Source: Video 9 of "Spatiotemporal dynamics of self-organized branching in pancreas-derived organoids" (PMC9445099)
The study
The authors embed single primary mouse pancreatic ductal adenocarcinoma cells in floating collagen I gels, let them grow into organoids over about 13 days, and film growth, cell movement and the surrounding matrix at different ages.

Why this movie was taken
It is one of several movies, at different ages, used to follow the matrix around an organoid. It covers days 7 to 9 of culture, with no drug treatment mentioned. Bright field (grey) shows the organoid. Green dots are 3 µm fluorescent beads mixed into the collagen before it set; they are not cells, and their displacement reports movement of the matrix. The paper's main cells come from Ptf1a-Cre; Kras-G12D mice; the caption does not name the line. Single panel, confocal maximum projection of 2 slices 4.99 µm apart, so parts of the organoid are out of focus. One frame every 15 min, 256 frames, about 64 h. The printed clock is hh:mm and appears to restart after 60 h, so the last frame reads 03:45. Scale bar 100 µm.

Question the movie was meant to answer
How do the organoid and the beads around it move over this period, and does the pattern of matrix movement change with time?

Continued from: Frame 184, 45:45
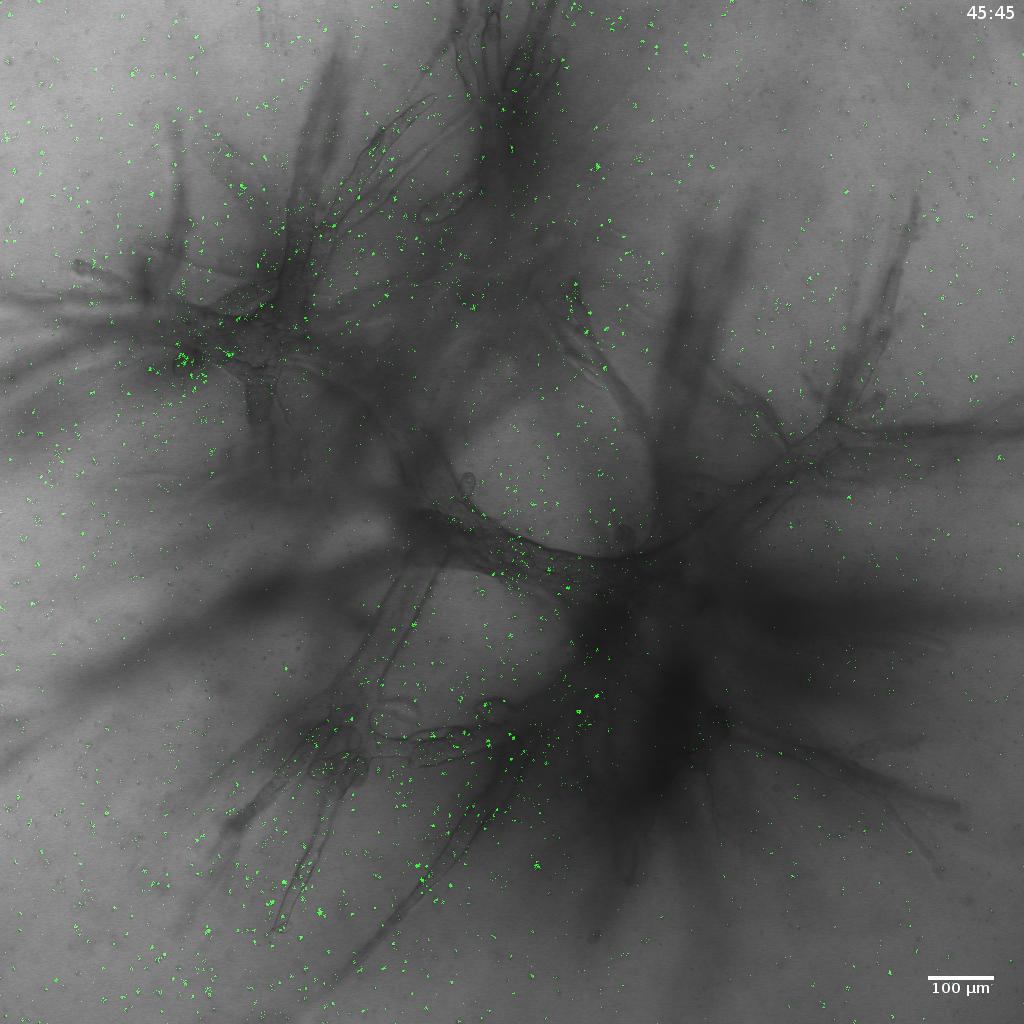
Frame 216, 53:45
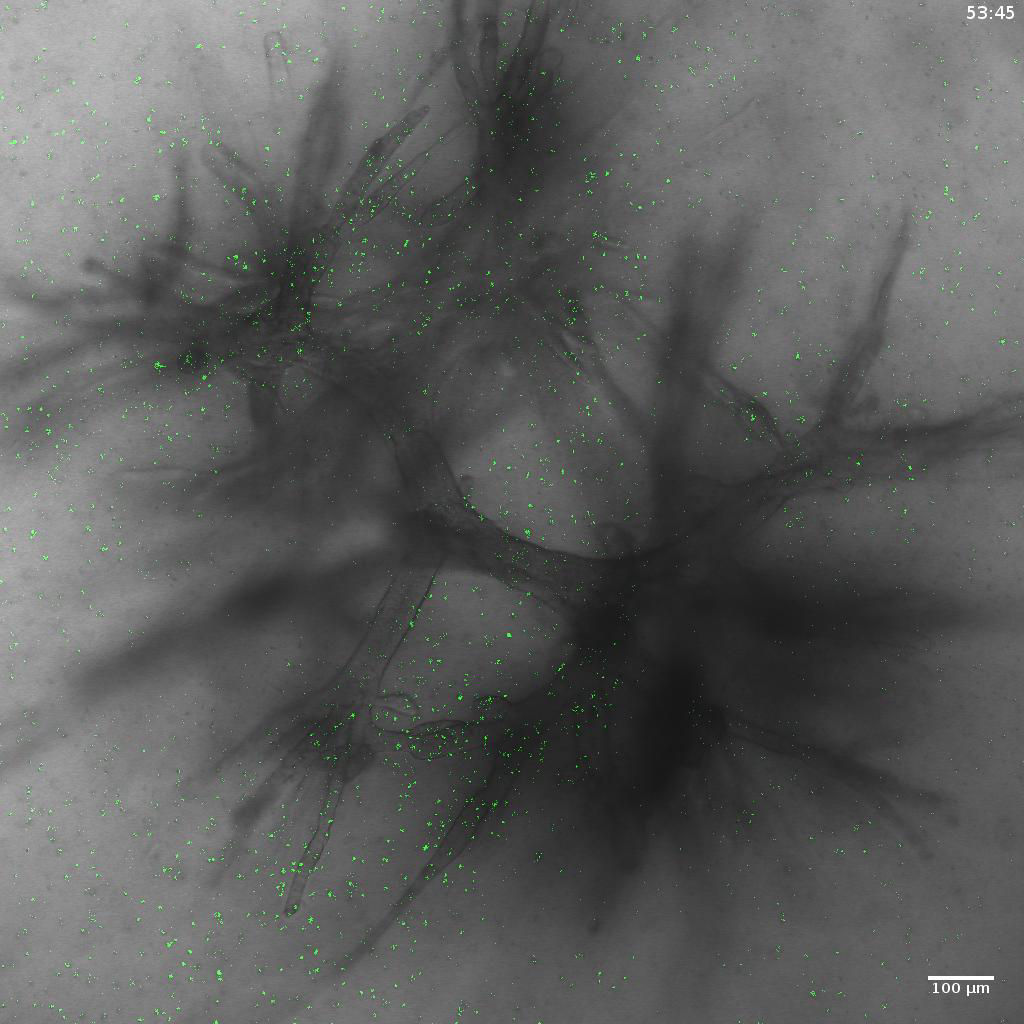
The organoid is still hauling collagen inward, and its contraction now shortens its own arms as well. Over eight hours the tip of the forked branch below the network is drawn in by about 35 µm, while beads around it move in about 24 µm. Most of the tip's retreat is therefore shared with the gel, and the rest is probably withdrawal of the tip itself. The branch's base moves much less, so arm and gel are compressed between base and tip. Beads on the opposite flanks come in about 10–14 µm and arm tips there about 20 µm.

The pull is not steady. Contraction speeds up to about 0.6% of the gel's area per hour near 49:00, then drops to about 0.4% by 51:00, and both halves of the field show this, so it is not a local artefact. Human mammary organoids also contract their gel discontinuously (PMC8115695); whether the cells pulse here, or temperature or focus contributes, is open.

Branches thicken visibly. The forked arm on the core's far side widens from about 39 to 48 µm and absorbs about 50% more light, the rounded outlines at the base of the fork become a solid knob, and blunt, round-ended lobes stand out near the long side arm. No arm clearly invades farther.

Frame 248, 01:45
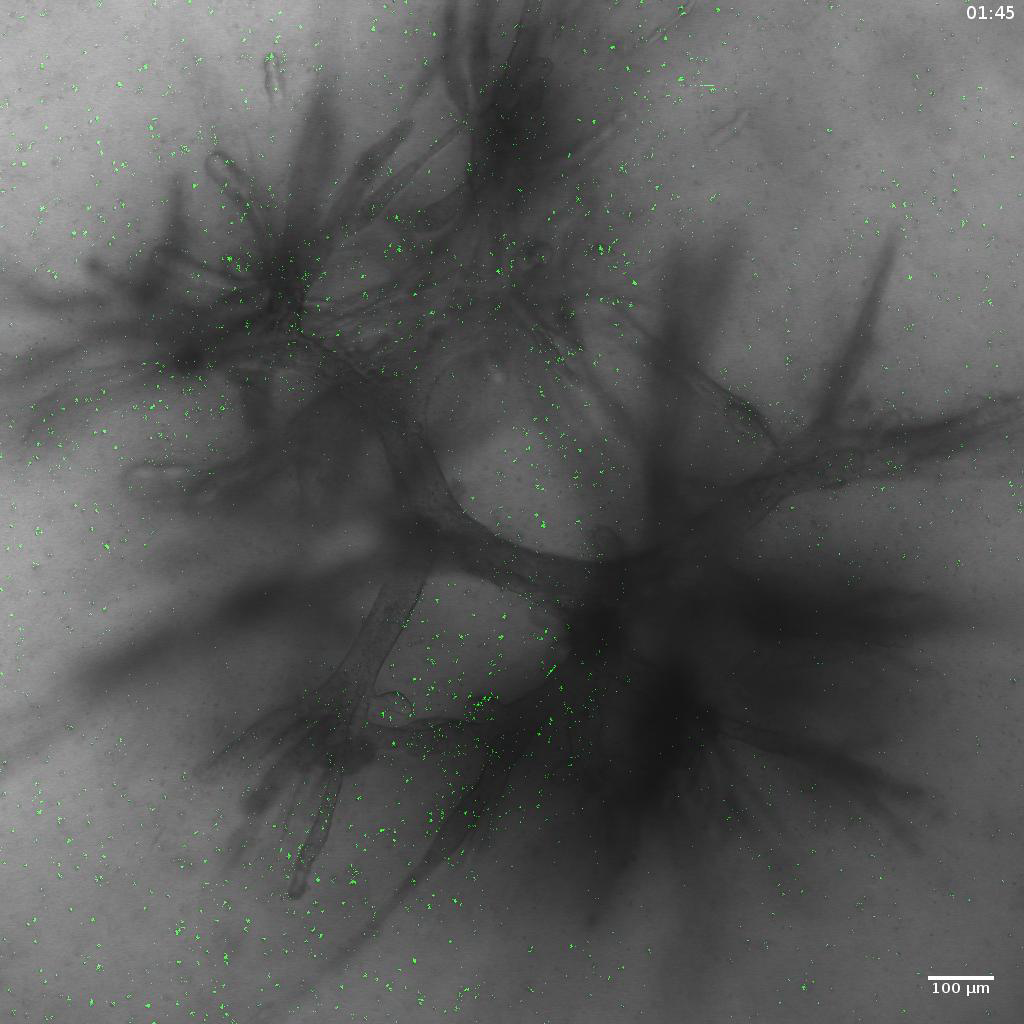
The organoid goes on contracting its collagen at an undiminished average pace, though in surges. The gel loses about 0.3% of its area per hour near 54:00–55:00, about 0.7% near 57:00–58:00 and about 0.5% afterwards. Over eight hours the forked branch's tip below the network is drawn in by about 22–28 µm, while beads around it come in about 18 µm and those farther out about 20 µm, so the arm is mostly carried with the gel. Tips on the opposite flanks and the upright arm on the far branch point also come in about 20–27 µm, while the fork's base hardly moves. Convergence this sustained from several sides fits contraction of the structure, probably by actomyosin, although the beads cannot separate active pulling from lasting collagen compaction.

Thickening now affects many branches, and no arm clearly invades farther. The forked arm on the core's far side reaches about 56 µm in width, and the far upright arm, once a pair of thin strands, has become a solid cone that absorbs about half as much light again as eight hours earlier. The lobes near the long side arm keep smooth, round ends. Cells probably pack into arms that are shortening, although part of the darkening may come from tissue overlapping in depth.

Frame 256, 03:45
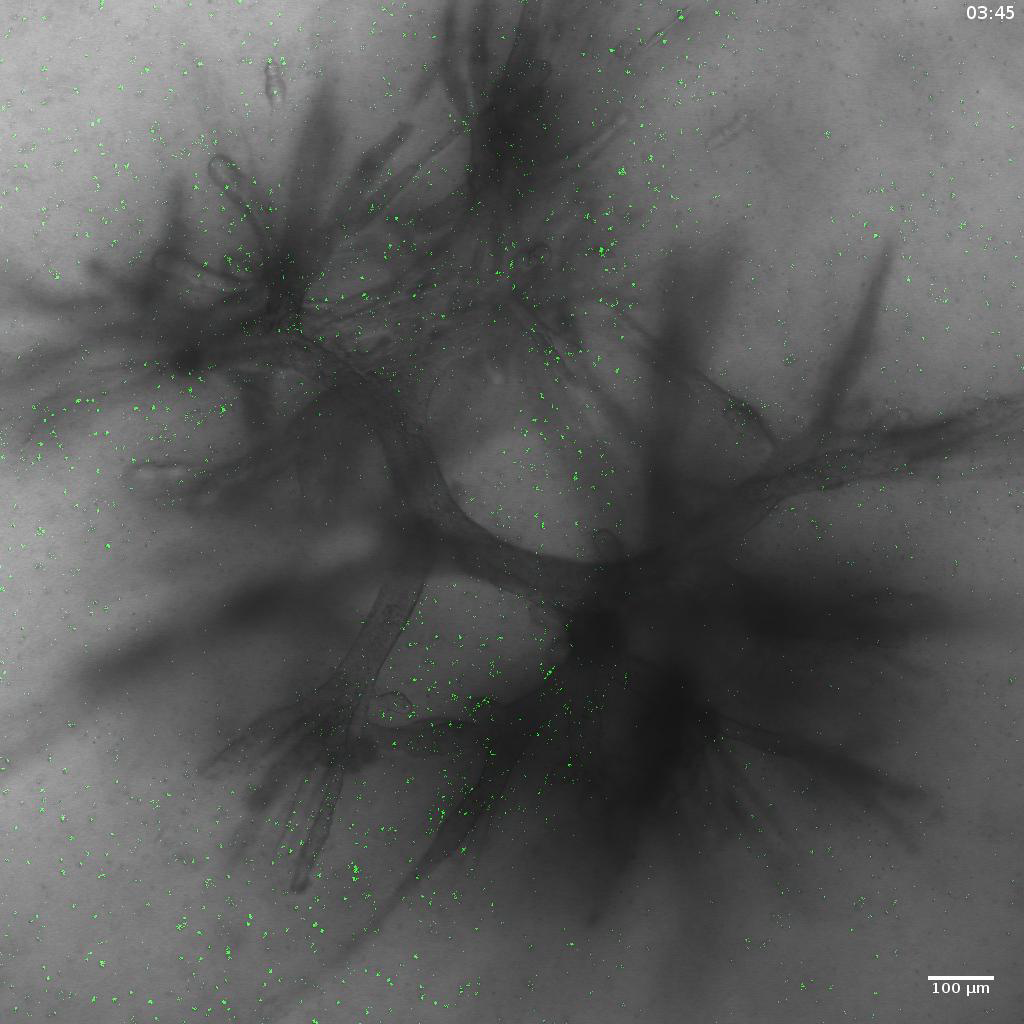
The organoid is still contracting its collagen as filming ends. In two hours the forked branch's tip below the network comes in about 10 µm and beads beyond it about 8 µm, and tips on the opposite flanks, including the upright arm on the far branch point, also shift inward by a few micrometres. Beads enclosed among the branches barely move. The gel as a whole loses area at about 0.4% per hour, within the range of the previous hours.

The arms stay thick and blunt. The forked arm on the core's far side holds a width of about 55–60 µm and the round-ended lobes near the long side arm keep their shape, so these forms last rather than flickering with focus. No arm clearly invades.

Over the whole movie, the matrix pattern does change: after an initial settling, nearly still gel accompanies branch extension, then converges inward from about 20–26 hours while arms stop extending, shorten and thicken. Cells probably shift from mainly advancing to net actomyosin-driven contraction, though without inhibition or a recoil test, active pulling and lasting collagen remodelling remain inseparable.

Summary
The organoid works as a branching, contractile epithelium: cells extend arms into collagen, then the attached network hauls that collagen back while its arms blunt and thicken. At first, organoid and gel drifted together and the gel drew in by roughly 4% of its area, both fading by about 04:00–05:00; settling after handling is the likeliest cause. Branches then invaded, many arms gaining roughly 25–85 µm in intervals of several hours between 05:30 and 25:30, with almost no net gel contraction until about 19:00. Contraction began at about 20:00–22:00, rose near 26:00 and averaged about 0.4–0.5% of gel area per hour from 31:00 to the end (63:45, printed 03:45), or about 3 µm per hour at the outer gel. The forked branch's tip below the network was drawn in about 75 µm over the last 18.5 hours; nearby beads moved about 50 µm, so most of its retreat was carried. From about 33:30 arms thickened, one from about 27 to nearly 60 µm. Actomyosin pulling through adhesions is the probable motor. The movie cannot separate live tension from lasting compaction.

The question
Yes, matrix movement changes. At 00:00–04:00 beads drift with the organoid and converge weakly, probably not cell-driven. From 05:00 to 19:00 branches lengthen through gel with no net contraction (area change within about 0.1% per hour). Area then falls by about 0.2% per hour at 22:00–25:00, 0.3% at 26:00–27:00 and 0.4% by 31:00, with beads on all visible flanks converging and moving more at the periphery than among the branches. The movie's own legend places the switch at about 26:15 and names the two phases Extension and Thickening; the tracking fits that, with a gradual start some hours earlier. Arms then gain no clear length, shorten and round off, matching the published description of the thickening phase in these organoids (PMC11269295). Few beads lie just ahead of advancing tips, so pulling or pushing by single tips is not resolved. One thin slab, shifting focus, a falling number of visible beads and one organoid leave depth, cause and generality open.

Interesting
1. *Extension stalls as contraction rises, and arms shorten while thickening.* The far upright arm ends about 70 µm shorter than at 25:30 and far more solid. Tips may lose grip, or arm and gel may be compressed together. Raising contractility with calyculin A stops extension in these organoids, retracts thin branches and makes bud-like ends (PMC11269295), so stronger contraction could itself cause the switch. Confidence: high for the stall and thickening, low for the cause. Test: inhibit myosin around 20 hours, tracking tips and beads in 3D; then lyse cells to measure recoil.

2. *Contraction comes in surges.* The rate swings between about 0.3 and 0.7% per hour, peaking near 49:00 and 57:00–58:00, in both halves of the field. Cells may pulse together, or temperature or focus may vary. Confidence: moderate for the surges, low for the cause. Test: film myosin activity and distant cell-free beads together.

3. *Branches bordering the enclosed gel become broad and smoothly curved.* The link between network and core becomes a continuous concave trunk as the space between two strands darkens. Line tension or cells filling the gap could do this. Confidence: moderate. Test: actin and membrane imaging in 3D, with laser cuts.

4. *The gel between the network and the dark mass beyond it fills with fine strands.* These may be two organoids connecting along collagen aligned by mutual pulling, or one organoid's branches overlapping in depth. Confidence: low. Test: label separate clones and image collagen by reflectance.

